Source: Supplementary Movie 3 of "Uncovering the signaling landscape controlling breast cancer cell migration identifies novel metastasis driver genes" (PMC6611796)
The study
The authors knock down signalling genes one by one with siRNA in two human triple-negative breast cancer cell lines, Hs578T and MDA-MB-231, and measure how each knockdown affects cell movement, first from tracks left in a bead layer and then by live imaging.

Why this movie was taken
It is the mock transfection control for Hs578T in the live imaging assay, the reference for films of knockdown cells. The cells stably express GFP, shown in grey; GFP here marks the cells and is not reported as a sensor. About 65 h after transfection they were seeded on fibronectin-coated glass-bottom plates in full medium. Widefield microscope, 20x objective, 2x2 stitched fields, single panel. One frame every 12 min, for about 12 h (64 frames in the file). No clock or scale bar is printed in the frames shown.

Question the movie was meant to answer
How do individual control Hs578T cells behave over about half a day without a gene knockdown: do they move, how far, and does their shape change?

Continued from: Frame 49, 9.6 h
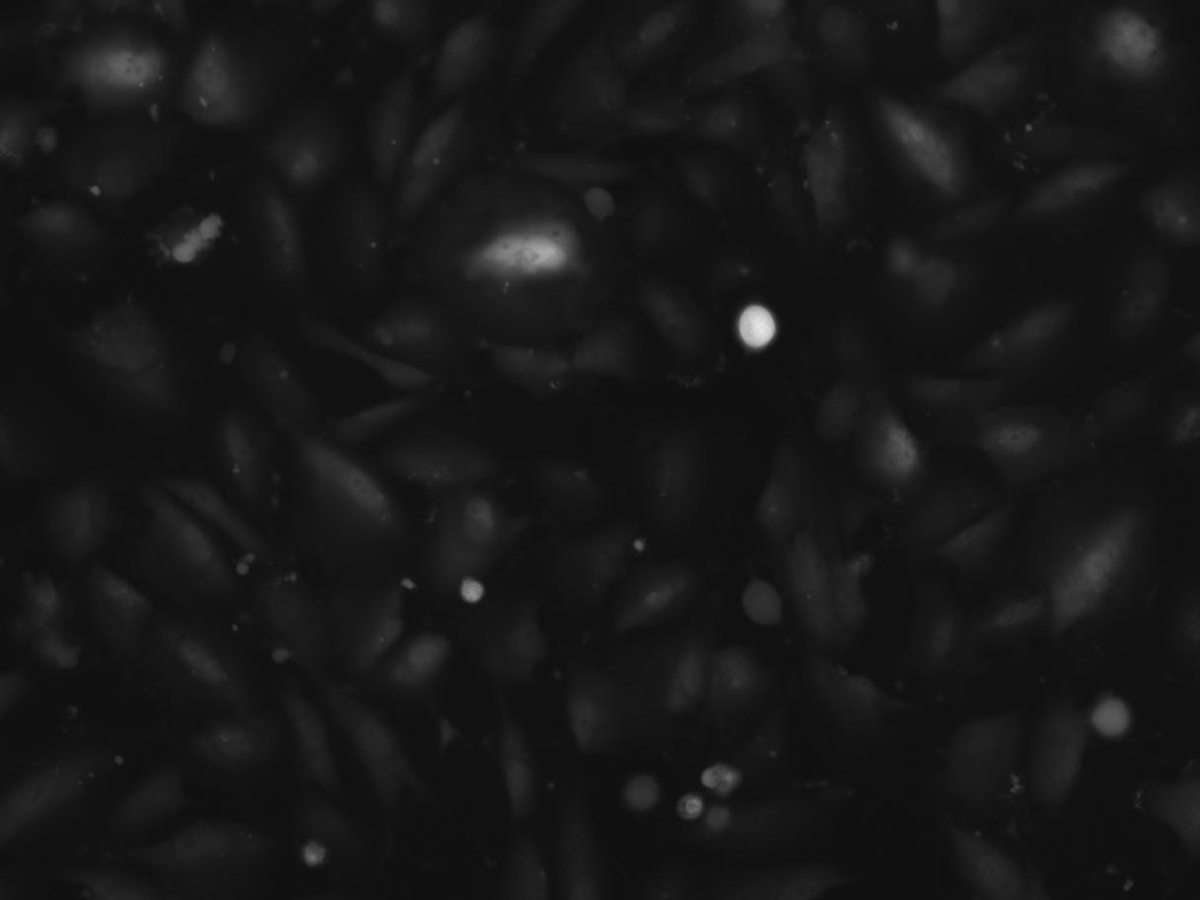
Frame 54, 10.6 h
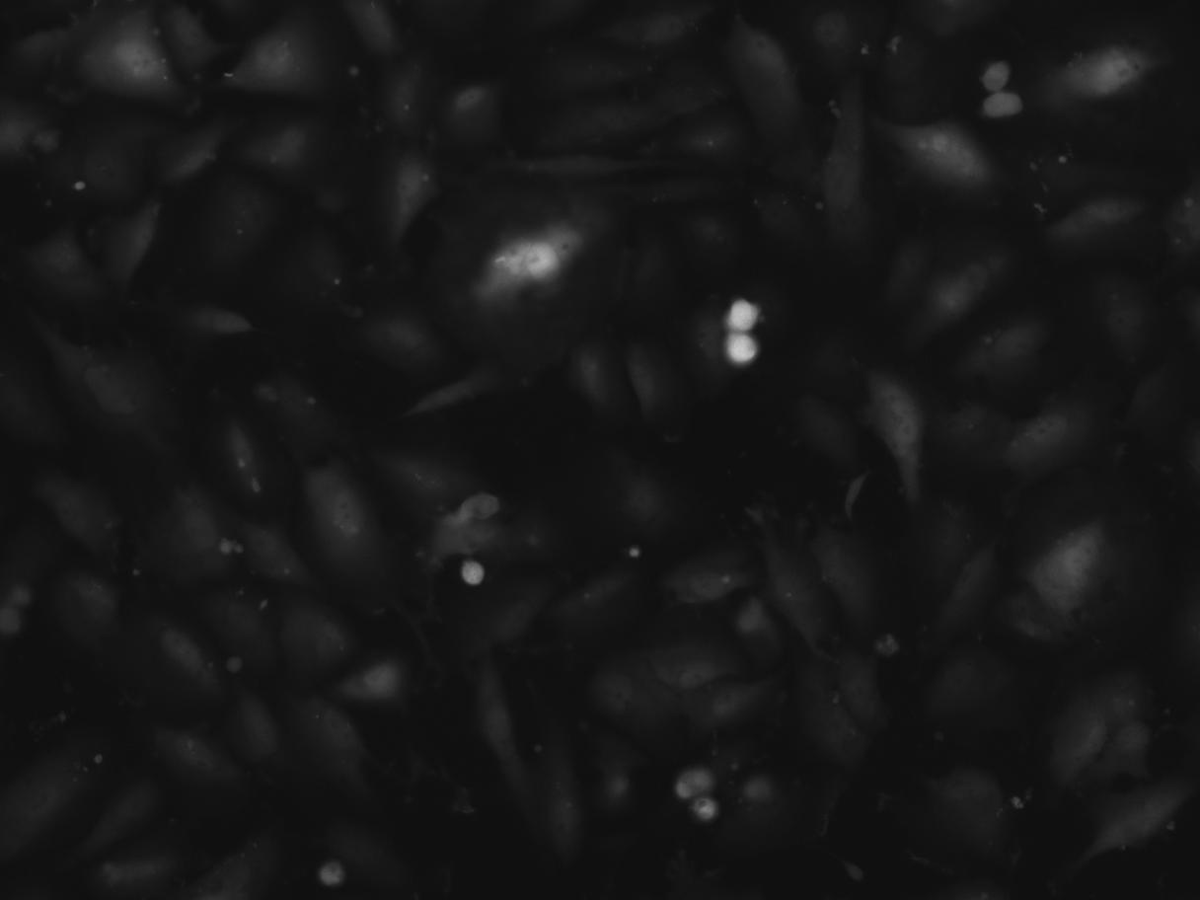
The former migrant divides, which settles the doubt left by its earlier reversible shortening: this time the rounding was mitotic. It stays an intense sphere through 10.0 h and is two touching bodies at 10.2 h. The daughters remain round together through 10.6 h while their shared axis turns, unlike pairs in which one sister spreads at once. The same control cell has therefore travelled, changed shape and divided.

The lower-right sphere becomes two bodies at 9.8 h; one flattens first, the other stays round until 10.4 h. The left-edge daughters also part ways: one is slender and spread by 10.0 h while its sister remains a bright rounded body through 10.6 h. The sphere below centre gives way at 10.2 h to two ragged, elongated bodies, and the dim sphere beside the mottled pair is two-lobed then, so both were probably mitotic. A new upper-right sphere, clear at 10.2 h, is a pair at 10.6 h. A spread cell beside a small bright round body balls up by 10.2 h, then turns lobed and flatter at 10.6 h, probably cleavage with early respreading. The rounded daughter beside the brightest lens flattens by 9.8 h.

The teardrop cell at right draws out a long tapered end, mostly by 10.0 h, with little travel. The brightest lens mainly reorients, and the mottled pair stays unspread.

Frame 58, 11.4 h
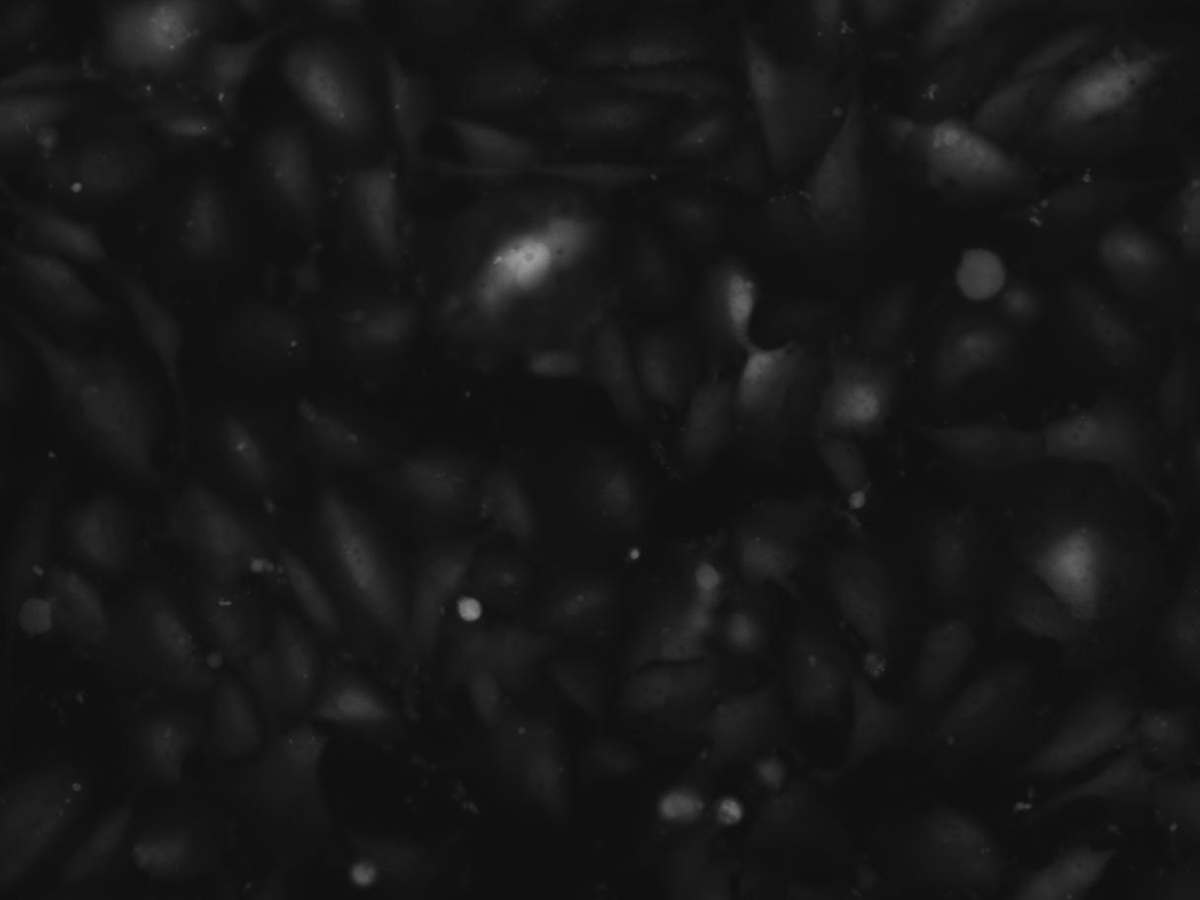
The former migrant's daughters finally re-adhere: they turn ragged by 10.8 h, flatten by 11.0 h, then draw apart, joined by a thin neck at 11.4 h. Rac-driven spreading in opposite directions probably stretches a persisting cytokinetic bridge, although a lingering cell-cell contact would look similar.

Division continues elsewhere. A spread cell near the centre pulls in to a teardrop by 10.8 h, is a sphere at 11.0 and 11.2 h, then becomes a small round body and a flattened, elongated one, probably daughters respreading unequally. The upper-right pair loses its rounded form by 11.0 h. A new sphere at upper right at 11.4 h is a mitotic candidate. The round body at the left edge is not: it is the slow daughter of the 9.6 h division, still rounded after 1.8 h.

Control cells also still migrate: the tapered cell at right pulls in its long tail by 11.0 h, rounds up and shifts about half its stretched length toward the daughters, so tail release here yields forward movement. In contrast, the large spindle at far right shortens into a compact teardrop almost in place as a neighbour spreads against it. The mottled pair separates without spreading, so those bodies were not firmly joined, and they probably drift rather than crawl.

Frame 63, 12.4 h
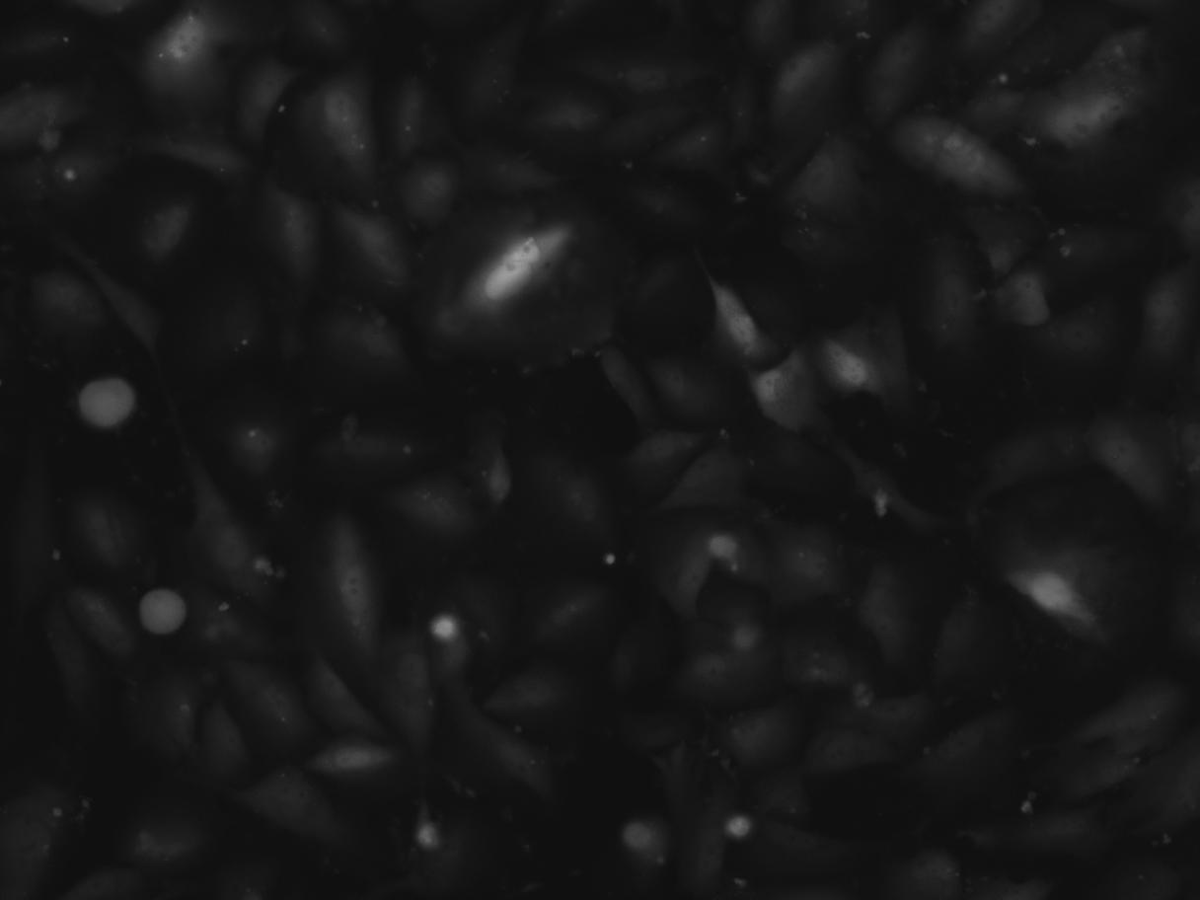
The control cells are still cycling and repolarizing near the end of the film. The sphere at upper right becomes lopsided at 11.8 h, lobed at 12.0 h and separate bodies at 12.2 h, then cornered and flatter at 12.4 h, so it was mitotic. Two spread cells on the left, one of them broad, become spheres by 12.0 h and stay round, probably in mitosis. The slow left-edge daughter, rounded since the 9.6 h division, finally dims at 11.6 h and is a slim, spread cell by 11.8 h: the delay was reversible, so the cell was viable. Near the centre, the small round body born at 11.4 h stays round.

The former migrant's daughters stay close together. The upper one draws a long tapered process away from its sister, probably a trailing tail or a new protrusion, while the lower one spreads with corners. They have not dispersed like the pair at 3.8 h, perhaps because a bridge or contact still restrains them. The cell that pulled in its tail earlier keeps approaching and now abuts them, which may also confine them.

The large far-right teardrop narrows into a two-tipped lens with only a short shift, so its rounding was reversible contraction. The brightest lens also slims in place. The mottled pair drifts further apart, still unspread.

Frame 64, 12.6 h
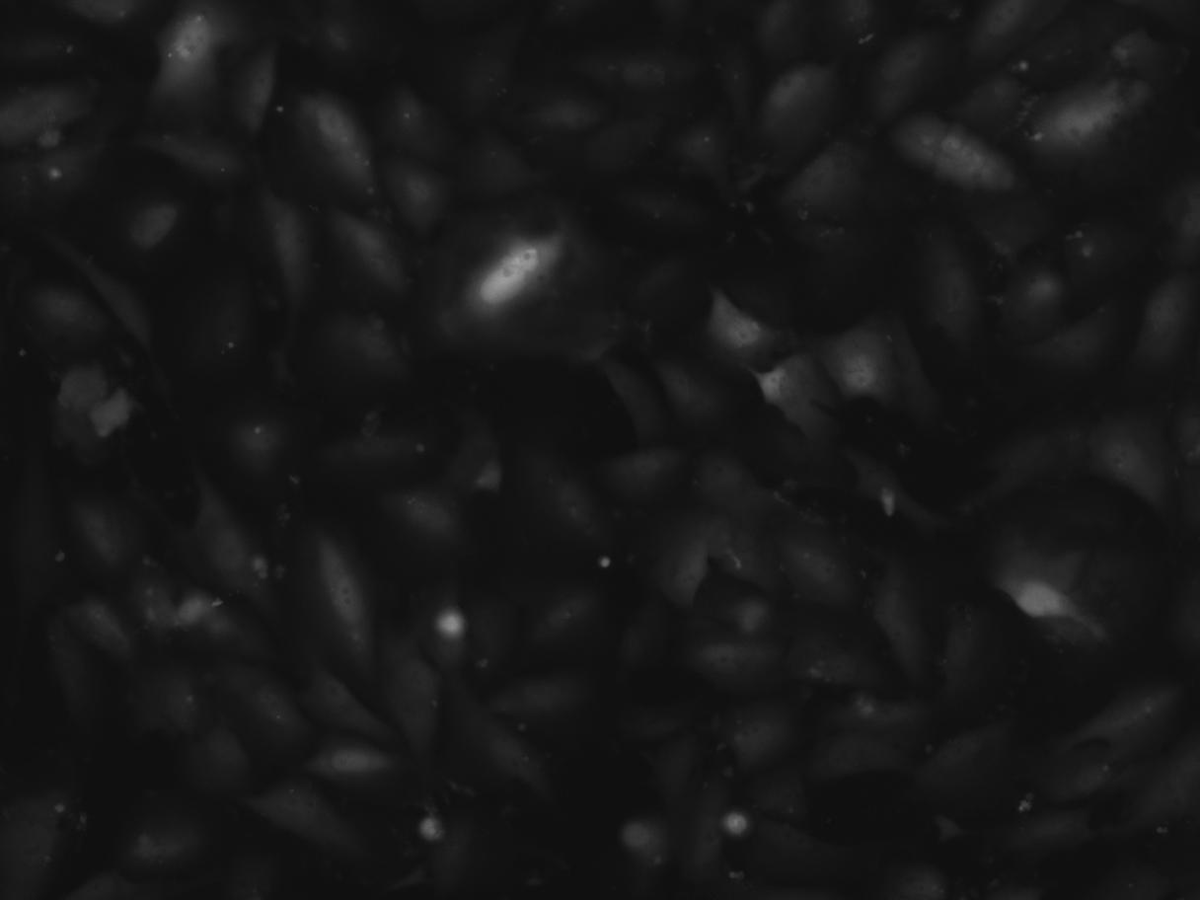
The two left-hand spheres leave mitosis within this single 12-min interval, so their rounding was reversible and mitotic. The upper one is now two ragged, angular bodies side by side, the picture expected when daughters bleb or ruffle as they re-adhere. The lower one has given way to a dimmer, irregular flattened patch, probably daughters already respreading, though two are not clearly resolved.

The former migrant's upper daughter pulls in its long tapered process and broadens into a triangle while its body barely moves. Myosin-driven retraction after the tip lost adhesion fits; that process therefore gained no ground. Its sister spreads wider beside it, and the two still do not disperse.

The small round body near the centre, rounded since its birth at 11.4 h, is replaced by a dim flattened area with a few bright specks. Late respreading of a slow daughter fits best, as other slow sisters did the same, although lysis is not excluded. The brightest lens and the far-right lens shift little. Control cells thus end the film still dividing and remodelling shape, with individual travel uneven and often modest.

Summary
Control Hs578T cells moved and changed shape through the balance of protrusion, integrin adhesion and contraction, probably Rac-driven at the front and myosin-driven at the rear; GFP shows only the outcome. From the first 36 min, cells extended processes, retracted tails and alternated between spindle, lens and triangle, often with little travel. Division repeatedly interrupted this: cells became spheres, paired within about 12 to 60 min, then respread (pairs at 1.4, 2.4, 3.0, 3.6, 5.6, 7.2, 8.8 and 12.2 h, among others). Often one daughter flattened at once while its sister stayed round, in some cases for over an hour. Daughters could migrate quickly: those born at 3.0 h had separated by 3.8 h, and one born about 3.4 h crawled over a body length by 4.4 h. One bright migrant advanced early, stalled around 5 h, contracted reversibly at 8.0 h, rounded at 9.6 h and divided by 10.2 h. Its daughters respread from 10.8 h but stayed close. A compact cell that moved early, then stayed round from 1.6 h, was lost just after 5.2 h, probably by lysis, and a smaller long-rounded cell crumbled at about the same time. Several mottled round bodies never spread.

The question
Partly answered. Control cells do move individually, but unevenly, and nearly all spread cells change shape. Tracked every 36 min, the bright migrant covered about six body lengths before dividing, yet lay only two lengths from its start at 10.0 h. The brightest large cell also ended about two lengths from its start, the elongated cell near the upper right less than one. Part of this is shared: from about 2.5 h the cells moved on average in one direction, adding up to roughly one and a half lengths. That could be layer streaming or stage drift; the elongated cell's failure to follow argues against a rigid shift of the whole field but does not exclude it. Subtracting the shared shift would leave the migrant about one length of net travel. Shape change without travel is clear at 6.8 h, in the large bright cell. Absolute speed needs a scale and fixed landmarks, and a knockdown effect needs comparison films.

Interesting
First, sisters often re-adhered unequally: in at least eight divisions one daughter stayed round after the other had flattened, from 3.6 to 4.8 h on the left and from 9.6 to 11.4 h at the left edge, then spread normally. In MCF10A cells, oncogenic Ras tilts the spindle and causes such asymmetric respreading, which MEK inhibition abolishes (PMC7614879). Hs578T is usually described as HRAS-mutant, so a tilted division that leaves one daughter off the substrate is plausible, but this movie shows neither spindle nor height. Confidence is high for the delay, low for the cause; side-view imaging of tubulin with and without a MEK inhibitor would test it.

Second, rounding had several outcomes: division, respreading (the migrant at 8.0 h), slow re-adhesion of a daughter, or loss after nearly four hours (the compact cell). Shape in one frame therefore cannot tell mitotic, newborn and dying cells apart. Confidence is high for the outcomes, low for the cause of loss. Histone H2B, annexin V and a membrane-impermeant dye would separate them.

Third, the bright round body and one of the mottled bodies, neither with a visible front, ended about as far from their starts as the shared shift would carry them, and the bright one followed a crawling neighbour until about 9.2 h. Drift, pushing or tethering could thus inflate migration tracks. I am moderately sure; fixed fiducial beads, viability staining and tracking with round objects excluded would test this.

